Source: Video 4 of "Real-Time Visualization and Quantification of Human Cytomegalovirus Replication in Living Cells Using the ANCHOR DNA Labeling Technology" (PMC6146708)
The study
The authors built a recombinant human cytomegalovirus (TB40-ANCHOR3) whose genome carries a short target sequence, ANCH3, and a gene for the protein that binds it, OR3, fused to GFP. They use it to follow infection in living human cells without fixation or staining.

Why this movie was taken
It follows the later part of infection in ARPE-19 cells, a human retinal pigmented epithelial line, infected at a multiplicity of infection of 1. Single panel, one colour. Green is OR3-GFP, made only in infected cells: unbound protein has no known localization signal and diffuses through the cell, while protein gathered on ANCH3 is designed to appear as spots marking viral DNA. Wide-field fluorescence, 63x objective, one picture every 30 min from 72 h to 6 days post infection (about 140 frames). No clock or scale bar is visible in the first and last frames.

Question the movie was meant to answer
What happens over this period to the GFP signal and to the infected cells themselves, and how do individual cells compare with one another?

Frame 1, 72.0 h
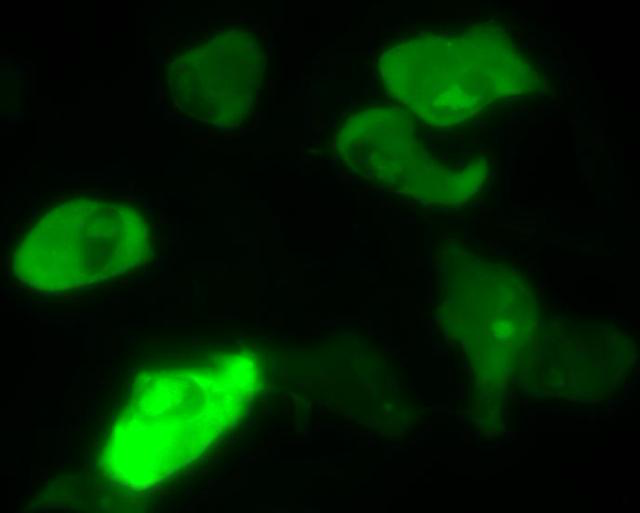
Human cytomegalovirus is replicating its DNA in the nuclei of these retinal epithelial cells, and by 72 h the cells are already at very different stages. From other work, the viral genome enters the nucleus, expresses its genes in a cascade and is copied in replication compartments that start as small foci, then enlarge and merge. New genomes are packaged into capsids there, and the capsids leave to mature in the cytoplasm. Here each genome copy adds ANCH3 sites that gather OR3-GFP, while surplus protein spreads through the cell, so the reporter shows both viral DNA accumulation and viral gene expression.

The brightest cell has a large OR3-GFP-rich compartment filling much of its nucleus, and its neighbour and the two upper-right cells also have broad or irregular ones, consistent with advanced replication. Another cell has one compact focus, and dimmer cells show only small spots, probably earlier or slower infections. At a multiplicity of 1, unequal genome doses and start times could explain this spread. Free OR3-GFP fills the cytoplasm, whereas nucleoplasm outside the compartments is often darker, perhaps because the protein enters slowly or is drawn onto viral DNA. Uninfected cells would be invisible. The movie will test whether the dim cells catch up and how long heavily infected cells survive.

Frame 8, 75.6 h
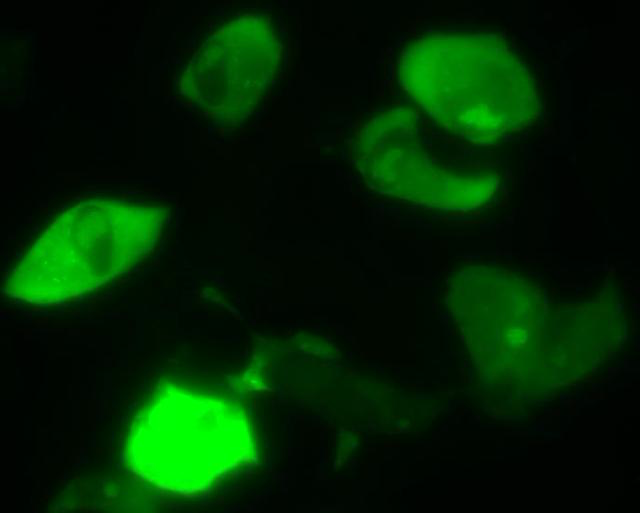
The most heavily infected cell pulls in its extension and contracts into a compact body, the interval's clearest change. Contraction is well under way by 74.1 h; by 75.6 h a small OR3-GFP-containing remnant, with a thin strand, lies apart at the dim neighbour's edge, probably torn off or left as adhesions let go. HCMV is known to remodel the cytoskeleton and loosen adhesion, and such rounding is a typical cytopathic effect, but the cell has not lysed: its OR3-GFP is retained. Its nucleus is now almost hidden, because a thicker cell and detector saturation raise the signal, so the brightening cannot be read simply as more protein.

The other cells also reshape. The left cell becomes spindle-shaped and gains small cytoplasmic puncta, possibly OR3-GFP in vesicles or aggregates; whether they contain viral DNA is unproven. The cell with one compact focus withdraws its tail while that focus hardly grows, so its replication is not visibly catching up yet.

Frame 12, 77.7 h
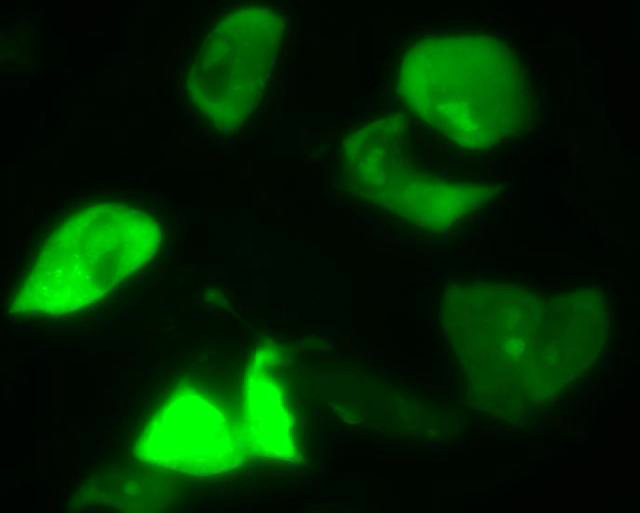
The contracted, heavily infected cell spreads again, so its rounding was reversible and it is still a motile cell. Its side facing the remnant makes contact by 76.7 h. Over the next hour OR3-GFP-rich cytoplasm fills a tall, broad-fronted lobe there, leaving a dimmer bridge to the main body. This probably combines actin-driven protrusion with cytoplasm flowing along surviving adhesions. The remnant is taken into the lobe, so it was probably still tethered by a strand too thin to see rather than torn off, though refusion is possible. The two bright masses could suggest division, but the bridge persists and HCMV is known to block normal cell-cycle progression. Saturation still hides the nucleus.

Elsewhere, the left cell draws in and rounds one end while keeping its cytoplasmic puncta, and the crescent-shaped cell sharpens its tail. In the dim pair, the compact focus scarcely enlarges; a fainter spot beside it is clearer, but could reflect focus rather than new replication.

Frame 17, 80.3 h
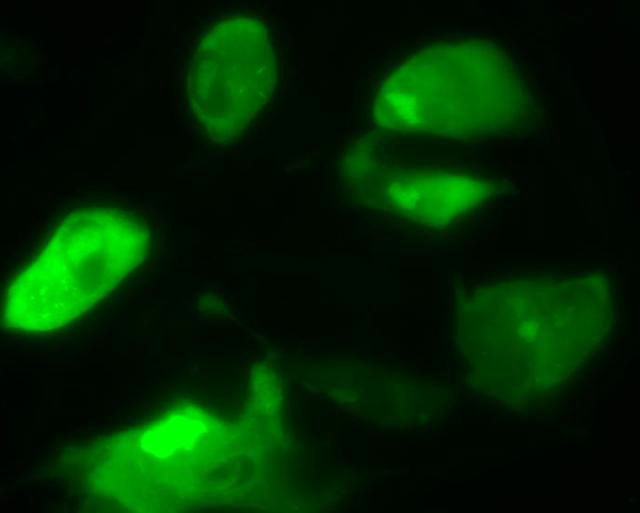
The most heavily infected cell first spreads, then probably fuses with a neighbour. Up to 79.8 h its two masses widen into one body across the bridge, which argues further against division, while the dim cell below slides away, mostly out of view. By 80.3 h the bright cell's cytoplasmic OR3-GFP has abruptly dimmed and reaches beyond its old margins, and an oval, nucleus-like outline appears near the old lower edge, away from the bright compartment. Membrane fusion with the dim cell, or with a flat cell making no reporter, would dilute free OR3-GFP into a shared cytoplasm this quickly. HCMV can make syncytia in ARPE-19 cells, but how readily depends on the variant: large ones with TB40/EE, rare and small ones with virus from the TB40-BAC4 clone (PMC12455921). Sudden flattening or partial leakage could also dim it, so fusion is not proven. The unmasked, irregular bright compartment remains, as expected if OR3-GFP is held on abundant viral DNA.

In the two upper-right cells the replication compartments shift within the cell body, probably carried with the nuclei as these cells reshape. The left cell blunts its pointed end, while the dim pair's compact focus still hardly grows.

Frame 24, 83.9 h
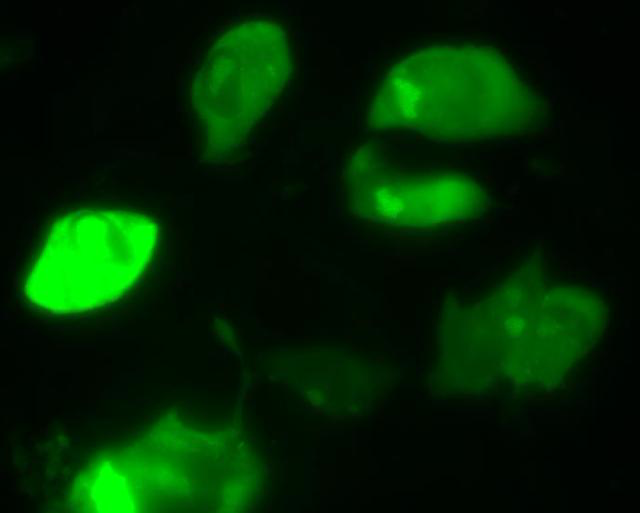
The probably fused, heavily infected cell is now contracting, but its membrane still holds. OR3-GFP stays in its cytoplasm for more than three hours after the abrupt dimming, which favours fusion or flattening over continuing leakage. Its upper edge is pulled into a concave arc between anchored points, and the lobe thins to a long strand with a club-shaped end, as expected when contractile cortex pulls against surviving adhesions. Faint granular material is left where the opposite margin withdraws, probably retraction fragments or blebs. The bright viral DNA compartment moves with the body toward that margin, remaining compact.

The left cell shortens and its signal climbs to saturation, hiding its puncta. Thickening probably contributes, though more reporter is possible. The dark nucleoplasm beside its replication compartment narrows, from either compartment growth or nuclear deformation.

The dim pair develops notches from 82.4 h, making its two cells easier to distinguish. Each has its own viral DNA: one cell holds the compact focus, which does not grow, and the other a small, faint focus that was already there at 72 h. The faint focus is only slightly clearer now, so replication in that cell is at most beginning.

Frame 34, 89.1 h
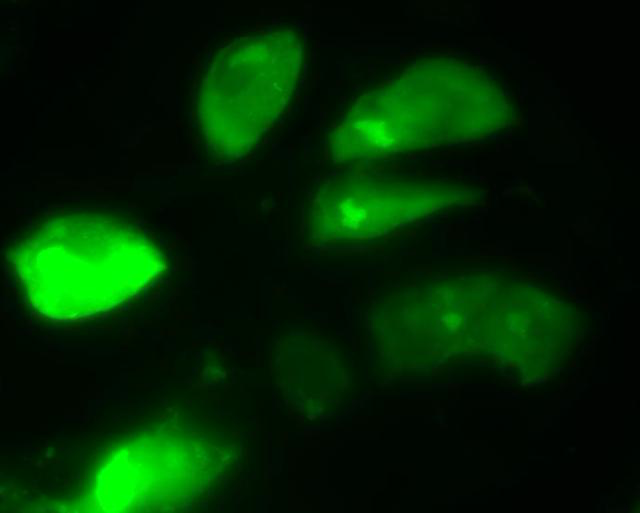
One dim cell is starting to catch up. In the dim pair, the faint focus of the second cell roughly doubles in area between 83.9 and 89.1 h and stands out more from its cytoplasm, while its neighbour's compact focus keeps its size and contrast. The unchanged neighbour makes a focus shift unlikely, so viral DNA is probably accumulating in one cell and not in the other, even though they touch.

The other infected cells are mainly crawling and contracting. The two upper-right cells shift toward their compartment-containing ends: the upper one withdraws its tail, and the lower one draws into a taper, briefly trailing a thin strand, probably a retraction fibre. The lower cell's arm reaches its neighbour by about 85.5 h. The dim link shows no obvious equalisation of OR3-GFP, so contact is likelier than fusion. The dim spindle cell beside the probably fused cell pulls in both ends and rounds, carrying two small foci to one edge.

The probably fused cell keeps contracting. Its strand persists to 88.1 h and thins until the club-shaped end looks isolated at 89.1 h, though a tether too thin to see may survive. The body retains its reporter, arguing against lysis. The left cell rounds, then re-extends; its thinner margin again reveals granular cytoplasm.

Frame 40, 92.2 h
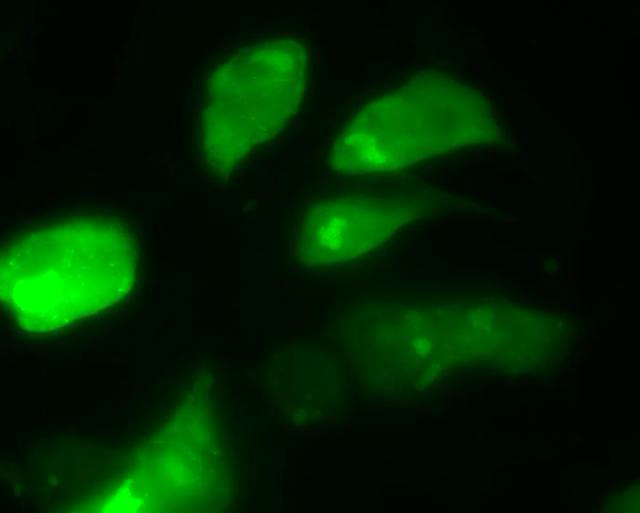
The probably fused cell re-extends toward the remnant at its upper side. A thin neck joins them by 89.6 h, then OR3-GFP-filled cytoplasm widens it into a broad wedge by 90.6 h. A fine surviving tether probably guided this protrusion, although the cell could have regrown to meet a detached piece. Such motility, with reporter still retained, argues that even advanced infection has not yet stopped the cytoskeleton or breached the membrane. The dim neighbour stays rounded beside it.

The left cell loses its pointed end, and its saturated area shrinks to a compact compartment, with cytoplasmic puncta and darker nucleoplasm visible again. Much of its earlier brightness was therefore probably thick cytoplasm, not an enlarging viral DNA compartment; some loss of reporter cannot be excluded.

The uppermost cell's margin becomes notched as it contracts. In the dim pair, the notch largely fills, leaving a rod-like strip, perhaps a folded edge. The second cell's patch broadens further, to about twice its area at 89.1 h, though no brighter, while its neighbour's compact focus stays unchanged. This fits a replication compartment still growing in one cell only, with nuclear flattening a possible contributor.

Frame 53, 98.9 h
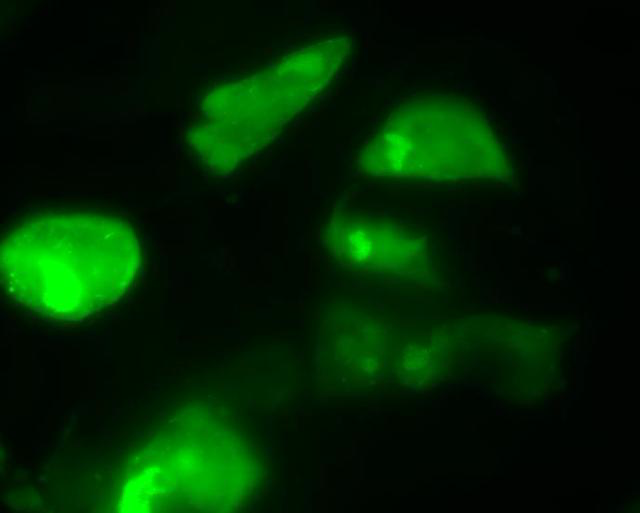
The dim pair separates, and the second cell's viral DNA compartment brightens strongly. A dark gap opens between the two cells by 97.9 h. The compact focus goes with one cell, while the growing patch travels to the inner end of the other, where the rod-like strip merges with its margin. Between 92 and 99 h the patch's contrast over its own cytoplasm nearly doubles, as the compact focus next door stays constant or dims slightly. Replication in that cell is therefore probably catching up, while its partner stays stalled.

The probably fused cell withdraws its wedge mainly after 96.9 h and becomes a dome, its lobed compartment advancing with the body. The rounded dim neighbour comes up against this dome and, by 98.4–98.9 h, begins to stretch along it. In the left cell, cytoplasm briefly clears or thins on one side at 94.3 h, then refills, while the saturated compartment shifts and reorients, probably with its nucleus.

The lower upper-right cell pulls in its long tail by about 95.8 h, leaving a forked rear, and extends a thin process at its compartment end by 98.9 h. The uppermost cell elongates, its opposite end notched. Such active contraction and protrusion, with reporter retained, argues against lysis.

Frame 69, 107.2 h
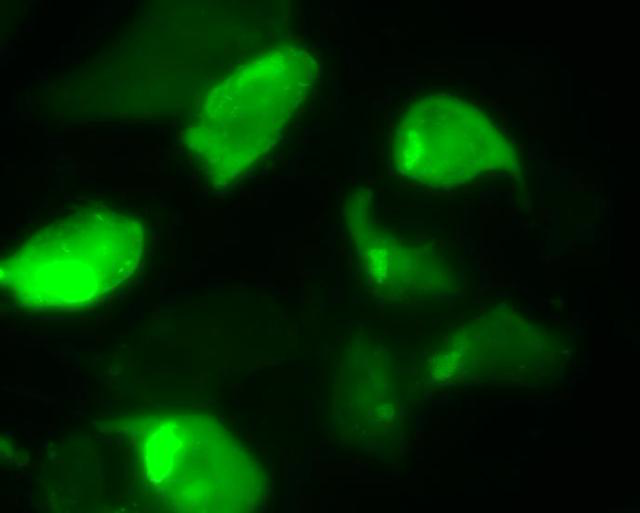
A previously inconspicuous cell is coming into view as an OR3-GFP producer, so viral gene expression is probably still starting or rising long after the first cells were heavily infected. This broad, flat cell beside the uppermost one emerges faintly from about 101 h and has brightened roughly threefold by 107.2 h, with no resolvable viral DNA focus. It could be a slow primary infection or a cell infected by progeny from neighbours.

The fainter outline that appears between the left and probably fused cells is less likely to be new. The rounded dim neighbour stretches along the fused cell's dome until about 100 h, is lost as a separate body over the next hour, and the flat outline then spreads over the same place, with small grains at its edge and a darker, nucleus-like oval. It has probably re-spread and thinned, though joining the dome is possible.

In the dim pair, the gap widens. One cell's patch is now a large, granular compartment, continuing its catch-up; the other's focus stays small.

The probably fused cell extends a thin process by 107.2 h, its lobed viral DNA compartment now a smoother oval. The left cell's compartment broadens, but saturation and nuclear reorientation leave growth uncertain. The lower upper-right cell fills its thin process into a curved arm, while its upper neighbour rounds around a trailing tail. None lyses.

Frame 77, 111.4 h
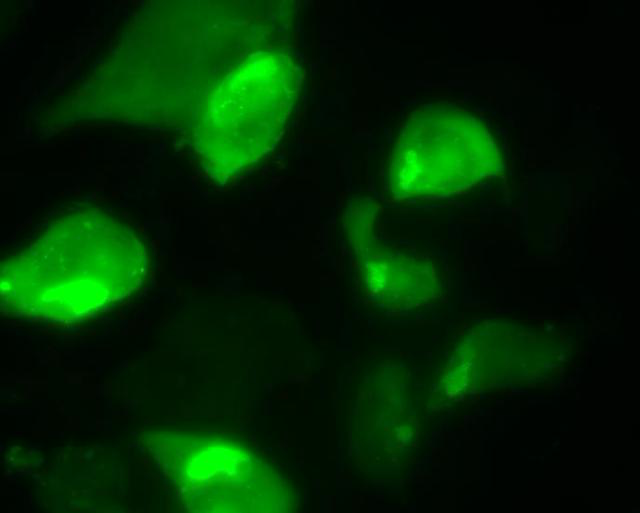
The broad, flat cell beside the uppermost one is now clearly making more OR3-GFP. Its signal rises by about three-quarters from 107.2 to 111.4 h while its outline barely shifts and the other cells change much less. All cells look brighter together at 108.8 h, so that step is not biological, but the flat cell goes on climbing afterwards; rising viral gene expression is likelier than migration or focus. It still shows no viral DNA focus, perhaps because genomes are few or lie outside the focal plane. The faint cell between the left and probably fused cells does not keep pace.

The probably fused cell's viral DNA compartment turns from upright to crosswise, mostly by 109.3 h, as its thin process shortens; by 110.8 h it is indented. The nucleus has probably rotated and deformed with the moving body, with little sign of new replication.

The left cell's saturated area shrinks after 109.8 h as its cytoplasm dims, so the earlier broadening was probably mostly thickness or nuclear orientation. In the dim pair, the large patch elongates and stays bright, while its former partner's focus remains small: two cells that began alike in brightness class now differ widely in viral DNA. The two upper-right cells draw in their tapered ends, still intact.

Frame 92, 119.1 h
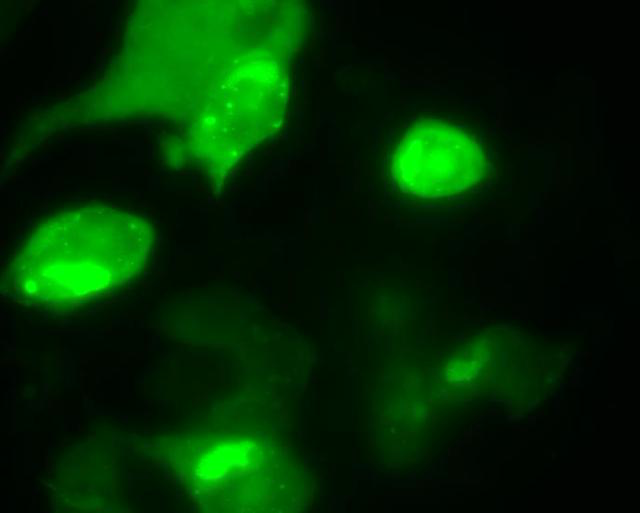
The lower upper-right cell becomes the first clear loss from the infected layer. It still has its curved arm at 112.4 h, but by 114.0 h it has collapsed into a small blurred body, and by 115.5 h only a diffuse haze remains. Its adhesions have probably failed, lifting it out of focus. Death is likely, but the frames cannot separate detachment from lysis with OR3-GFP leakage. Its upper neighbour rounds and brightens, mostly after 117.6 h, keeping its reporter, so thickening probably contributes.

The broad, flat cell keeps brightening and grows a long tail. A dark oval, possibly its nucleus, shows no viral DNA focus. The uppermost cell gains brighter puncta, whose viral DNA content is unproven, and a bleb-like bulge enlarges beside it.

The faint cell beyond the probably fused one now brightens: from about 115 h the signal over it nearly doubles and it forms a curved lobe joined to its neighbour. The fused cell's cytoplasm dims before this, to about 115 h, and then holds steady, so reporter passing between them is possible but rising viral expression in the faint cell is needed too. The fused cell's viral DNA compartment stays bright. In the dim pair, the small-focus cell blurs, probably rounding or lifting, while the other keeps its large, now compact compartment.

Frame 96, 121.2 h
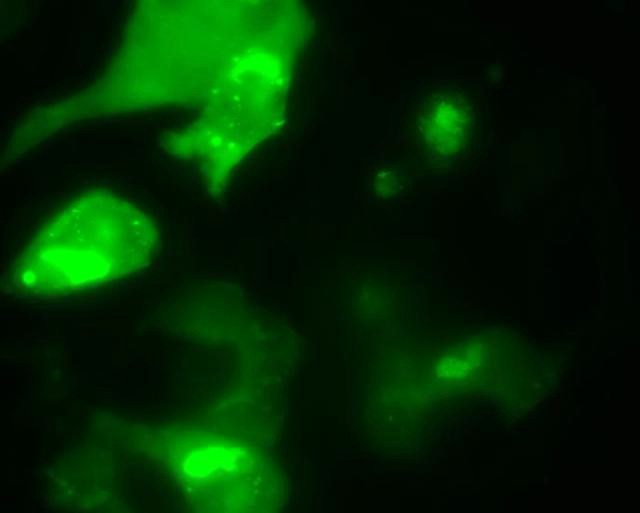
The rounded upper-right cell dies within about an hour, the first death seen step by step. It contracts into a tight, bright ball by 119.7 h, throws out large blebs by 120.2 h, and by 120.7 h has broken into a main body and smaller vesicles containing bright grains. Blebbing is typical when actomyosin tears the cortex from the membrane, as in apoptosis, but caspase activity is not shown. OR3-GFP then fades sharply, probably leaking through a failing membrane as in secondary necrosis, although bodies lifting out of focus could contribute. The remaining grains may be aggregates or viral DNA. The earlier rounding was therefore probably a prelude to death, making death likelier for its lost neighbour too.

The broad, flat cell brightens further, and its boundary with the uppermost cell becomes indistinct, so fusion or overlap is possible. The bulge there widens into a lobe continuous with the cell body, rather than detaching. Elsewhere, the left and probably fused cells keep their bright compartments, so heavy infection does not kill all cells together.

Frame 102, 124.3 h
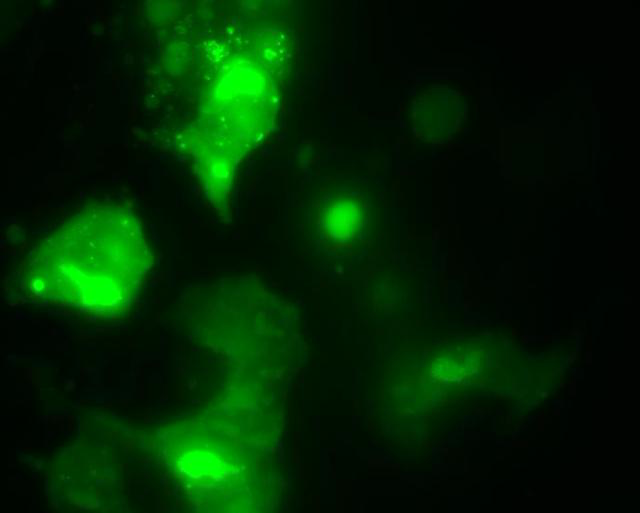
The broad, flat cell beside the uppermost one dies abruptly. It is still spread, with its long tail, at 122.8 h, but by 123.3 h it has drawn in and broken into bright, bleb-like bodies. OR3-GFP then fades from most of the debris within about an hour, leaving pale vesicles and bright grains, as expected if membranes fail soon after blebbing. In fibroblasts, HCMV infection likewise ends in fragmentation, there independent of caspases and first seen at about 120 h (PMC2528007). No viral DNA focus was resolved in this cell, so a large, visible replication compartment is not an obvious prerequisite for death, although overlap could have hidden one. The bright ball drifting off is probably one of its fragments.

The uppermost cell keeps its cytoplasmic reporter and compartment, so I now favour overlap over the fusion I had allowed for. Its compartment looks rounder and larger, but nuclear reorientation or overlying debris could explain this. Its puncta gather into a bright body near the tapered end, of unproven content.

The earlier corpse fades to a smooth ghost. The lobe joined to the probably fused cell brightens further while that cell's cytoplasm does not dim, so the lobe is probably making its own OR3-GFP. Small curved bodies sharpen along its edge, possibly viral DNA compartments in a cell that was very faint a day earlier.

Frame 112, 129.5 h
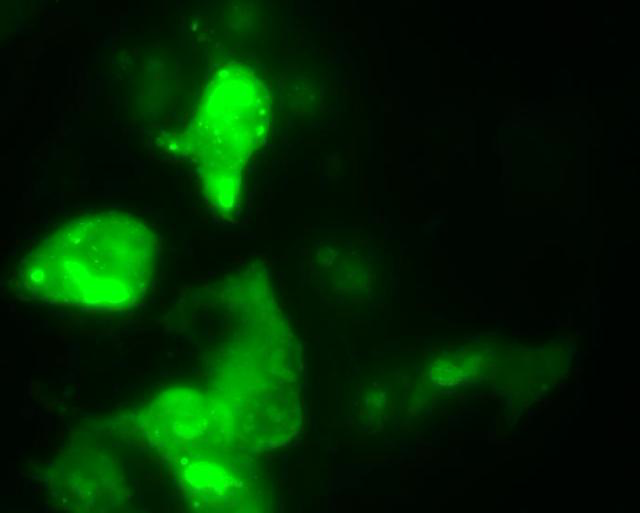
One cell of the dim pair probably dies before ever catching up. It has been blurred and hazy for hours, as if rounded or lifted; at 124.8–125.9 h bright grains and small bodies break out across it, and by 126.9 h only a small blurred remnant is distinct. This looks like fragmentation followed by loss of reporter, though the trigger is unknown and haze hides how much OR3-GFP leaves. Its partner, whose viral DNA compartment did enlarge, keeps its patch and outline, so death is still cell by cell.

The probably fused mass reshapes, mainly after 126.9 h. Its upper lobe thins to a veil around a dark gap, while a rounded bulge rises beside the bright viral DNA compartment. Darker ovals holding bright curved bodies stand out in the lobe from about 127 h, and probably mark nuclei with their own replication compartments, as in a syncytium, though overlapping separate cells would look similar. The lobe's summed signal rises by more than half from 124.3 to 129.5 h. Thickening alone should not add to the sum, so more reporter is probably being made, with cell movement contributing.

The uppermost cell compacts and brightens as its dense body shifts into the tapered end, and the left cell rounds after 128.5 h. Both retain reporter; thickening and saturation leave new replication unproven.

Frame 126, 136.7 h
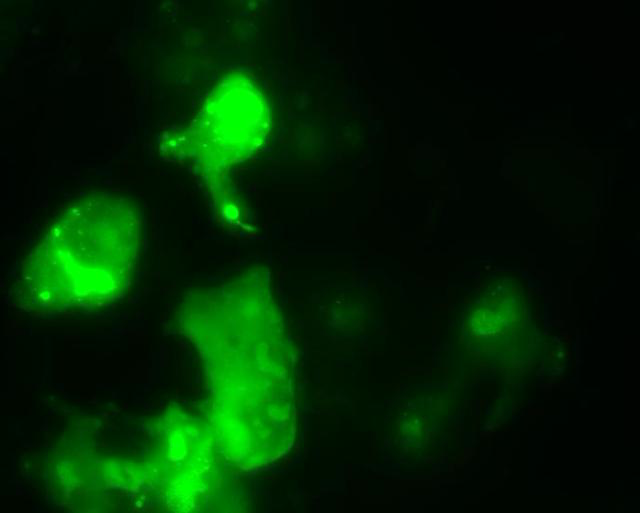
The probably fused mass is pulling itself into distinct domains, which weakens my case for one fully shared syncytium. From about 132 h its lower part contracts into a ragged, spiky body around a persistent bright oval, probably a viral DNA compartment in its own nucleus, with the original bright compartment just below it. The tall lobe instead spreads at its top into a sharper, flatter sheet, and a dark seam separates the two by 135.7 h. Closely overlapping cells, or a syncytium tearing under tension, could both give this. The curved bright bodies along the lobe's edge persist while the lobe changes shape, which fits viral DNA compartments better than folds. Strands to the lower-left cell stretch around a gap, where granular material gathers.

The uppermost cell draws cytoplasm toward its rounded, saturated compartment, thinning its taper to a stalk that holds the dense body; this could precede death. The dim pair's survivor shortens and moves away from its partner's blurred remnant; its compartment, much larger than at the start, has stopped growing clearly. The left cell's compartment hardly changes. None of these main cells visibly lyses.

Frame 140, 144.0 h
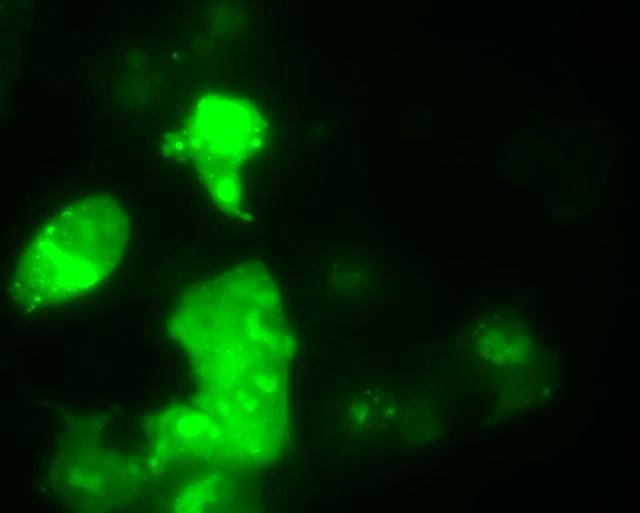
At six days, heavily infected cells still hold their reporter, and no main cell visibly lyses. The probably fused mass's tall lobe brightens and fills out. The curved bodies along its edge sharpen into separate, granular clusters, probably viral DNA compartments, perhaps in several nuclei. If the lobe descends from the faint cell that lay there at 107 h, one of the dimmest cells has caught up most. The oval compartment below turns crosswise by about 140 h, probably with its nucleus, but a seam keeps sharing unresolved.

The dim pair's remnant resolves into several foci from about 141 h, beside faint cytoplasm, and the signal there rises again. This weakens the case for its death: a dim, living cell could be replicating viral DNA, though refocused debris remains possible. Its partner's compartment, now granular, covers several times the area its focus had at 72 h, so that cell's catch-up has lasted.

The uppermost cell draws its enlarging dense body inward as the stalk shortens, so death has not followed. A very faint, broad cell becomes outlined at the far right, perhaps through late viral expression. Infection thus ends as it began, unsynchronised: some cells with early compartments persist, while two others like them and a cell without a resolved focus were lost.

